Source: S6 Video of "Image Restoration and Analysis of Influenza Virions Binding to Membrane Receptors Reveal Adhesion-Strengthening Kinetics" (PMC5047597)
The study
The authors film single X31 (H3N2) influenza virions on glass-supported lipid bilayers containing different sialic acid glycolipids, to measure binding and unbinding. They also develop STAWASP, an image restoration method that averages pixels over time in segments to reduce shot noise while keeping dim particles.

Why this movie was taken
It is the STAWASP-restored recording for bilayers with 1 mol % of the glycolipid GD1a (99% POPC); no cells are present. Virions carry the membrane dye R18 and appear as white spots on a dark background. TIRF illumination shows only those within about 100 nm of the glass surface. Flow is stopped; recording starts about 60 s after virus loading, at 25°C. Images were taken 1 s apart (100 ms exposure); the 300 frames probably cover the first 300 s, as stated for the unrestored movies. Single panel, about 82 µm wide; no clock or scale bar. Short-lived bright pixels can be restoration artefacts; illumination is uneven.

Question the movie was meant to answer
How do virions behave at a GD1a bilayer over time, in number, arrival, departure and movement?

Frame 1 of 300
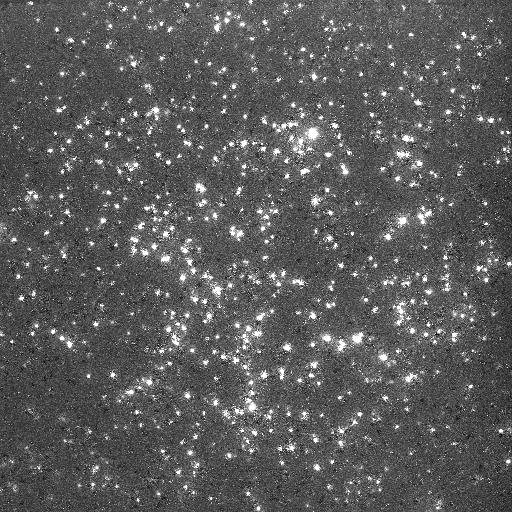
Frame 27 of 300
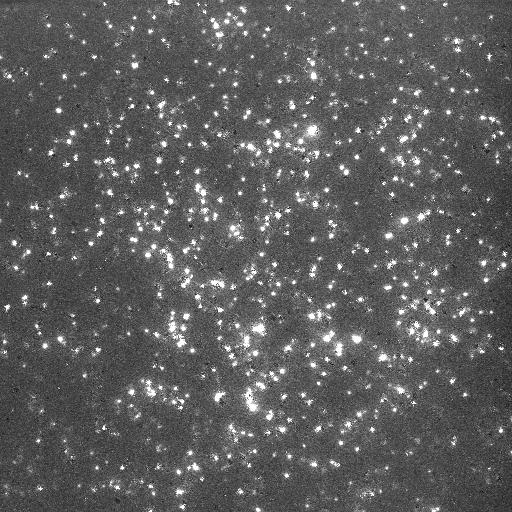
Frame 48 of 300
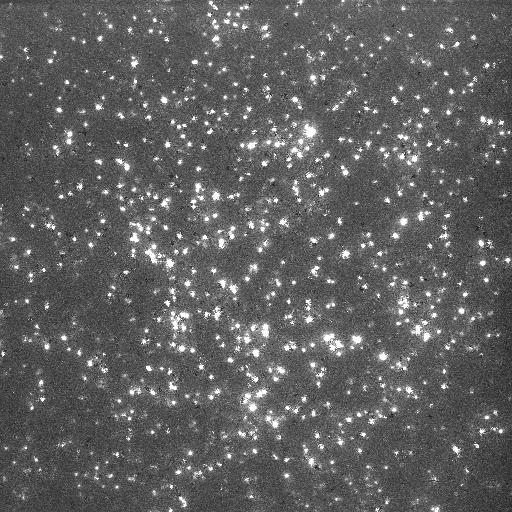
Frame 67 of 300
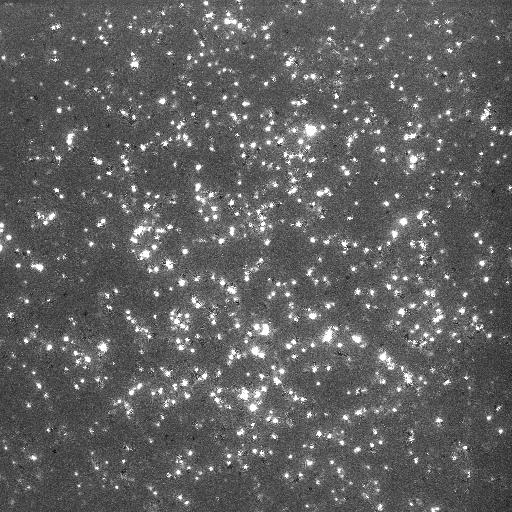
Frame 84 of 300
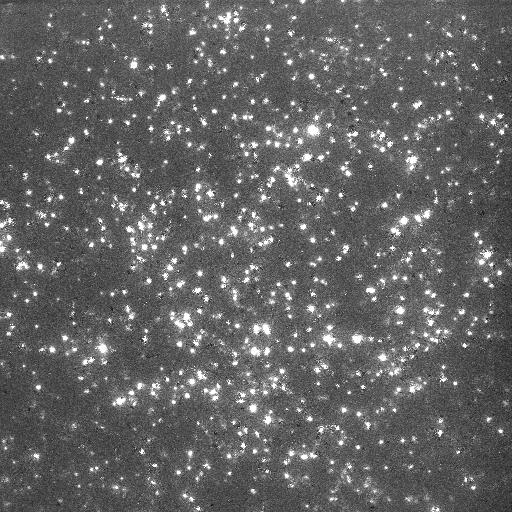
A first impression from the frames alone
The net gain in bound virions is almost entirely a gain in restrained ones. Seen and counted in the notes: virion number rises about 35-40% and then nearly levels off. The share keeping its place for 30 s grows from about a quarter to about 40%, so the mobile population stays about constant while the held one roughly doubles. Known: hemagglutinin-sialic acid bonds are individually weak, and neuraminidase can remove receptor, which would be expected to loosen virions. Inference: bound virions mature by recruiting more GD1a, or a limited mobile pool feeds a growing set of traps such as defects or already held virions. A constant mobile pool beside a growing static pool resembles a two-step landing, sliding and arrest process. Static virions are also easier to detect, so part of the trend could be a detection bias.

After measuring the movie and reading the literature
Long-held flu virions accumulate while mobile ones plateau
On one receptor-bearing membrane, most of the growth in attached flu particles over five minutes (about 70% in the raw film) is in those staying put for 30 seconds or more, as expected from a steady rate of stopping with very unequal stay times.

Cause cannot be tested here: there is one GD1a recording, no replicate, wash-out, inhibitor or receptor series. What can be tested is the count and its kinetics.

The count holds, with one correction. In the restored film 195 of the 200 spots gained are virions that hold position for 30 s (164 to 359), and the rest stay at 501-506. In the raw film of the same field it is 138 of 199 (120 to 258), with the rest rising 541 to 601. So the gain is mostly, not almost entirely, in held virions. Injected static and mobile spots show no bias large enough to make the trend; drift is below 1 px.

The explanation is more ordinary than a maturing population. If virions stop at a constant rate and stay for very unequal times, short stays equilibrate before filming begins while long stays go on accumulating. Holds of at least 30 s begin at 144-163 per 40 s in the restored film and 135-173 in the raw film, without trend. The chance that a stop becomes long is 0.121 then 0.129, and 0.107 then 0.111, between halves. Four cohorts of stops have similar survival. Rates and survival from the first 150 frames predict how many later-starting holds are present afterwards: in the raw film 169, 242 and 279 predicted, 179, 240 and 253 seen at frames 200, 240 and 265. The last point is 9% low, so a slight slowing is not excluded.

Landing, sliding and arrest is only weakly supported. A loose spot often precedes a first-time hold (excess 0.32-0.48 within 8 px), but most of it lies within 3 px and may be the same virion; at 3-8 px it is 0.13-0.14 and short stops show as much. New holds do not cluster near held ones. Sites are reused more than expected; much is the same virion refound, but an excess at gaps of 40-100 s leaves favoured sites open. On GM3, one recording, held virions also account for the gain, with few mobile ones.

The movie cannot say whether a virion's grip strengthens with contact or virions differ from the start. The source paper holds the ingredients: stop-and-go motion, immobile counts, arrivals by minimum stay, heavy-tailed survival and a constant-arrival sum, but not the held/mobile split over time. Its long-cutoff arrival curves bend, which mine do not. Move-then-arrest influenza virions are known on fetuin glass. This is a sound but largely expected result from one recording.

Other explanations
1. Population-wide maturation with film time (later stops last longer): about 5%; no change in P(>=30 s) between halves or in cohort survival. Within-virion strengthening with contact time is NOT excluded.
2. Two-step landing, sliding and arrest as the main source of held virions: about 30%, compatible with the best explanation; displaced-neighbour excess is only about 0.13-0.14 per hold, and short stops show as much (0.17-0.20).
3. Traps (favoured sites, held virions) as main cause: about 10%. No enrichment near existing holds (0.26 vs 0.30 neighbours within 10 px in S6, 0.21 vs 0.21 in S4). Against this dismissal: 29-33% of new holds reuse an earlier held site against 7.6% of short stops. Much is the same virion refound (gaps under 10 s; brightness ratio IQR 0.90-1.06 vs 0.78-1.24 for random pairs), but a 3-6-fold excess over the surrounding ring persists at gaps of 40-100 s, and the brightness match was not split by gap. Loosely confined virions or sites remain open.
4. Detection or restoration bias: about 5% for the trend; restoration does inflate the held share (97% vs 69% of the gain).
5. Neuraminidase loosening: no decline in P(>=30 s) over 300 s; no inhibitor, so a weak test.

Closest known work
Nearest: PMC5047597 (opened, source): same recording; gives arrival rates, survival and a constant-arrival sum. Left as new: the held/mobile split over film time and the check that stopping rate and stay times do not change between halves.
PMC5366856 (opened, passages): R18-labelled influenza A on fetuin glass; crawling, gliding, stationary phases; model of moving until tight rebinding. Differs: immobile receptor, no pool sizes after loading.
PMC6107293 (opened, passages): biolayer interferometry; virtually irreversible binding without NA activity, NA-driven rolling. Differs: ensemble curves, other strains.
PMC3828148 (opened, passages): SV40 on GM1 bilayers; receptors gathered until binding is stable, very fast at 1 mol%. Differs: virus.
PMC8421089 (opened, passages): review of virus tracking on bilayers.

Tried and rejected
Arrest as the source of many holds: narrowed after the 3-8 and 4-10 px rings gave little excess. Unmerged episodes: many same-virion refinds, so merged. A whole-film renewal sum was partly circular and was replaced by a first-half to second-half prediction. First merging script gave no output. Clustering around held virions: none. One literature search returned nothing relevant. No two-state mobility fit: at 1 frame/s and this density mobile identities are unreliable.

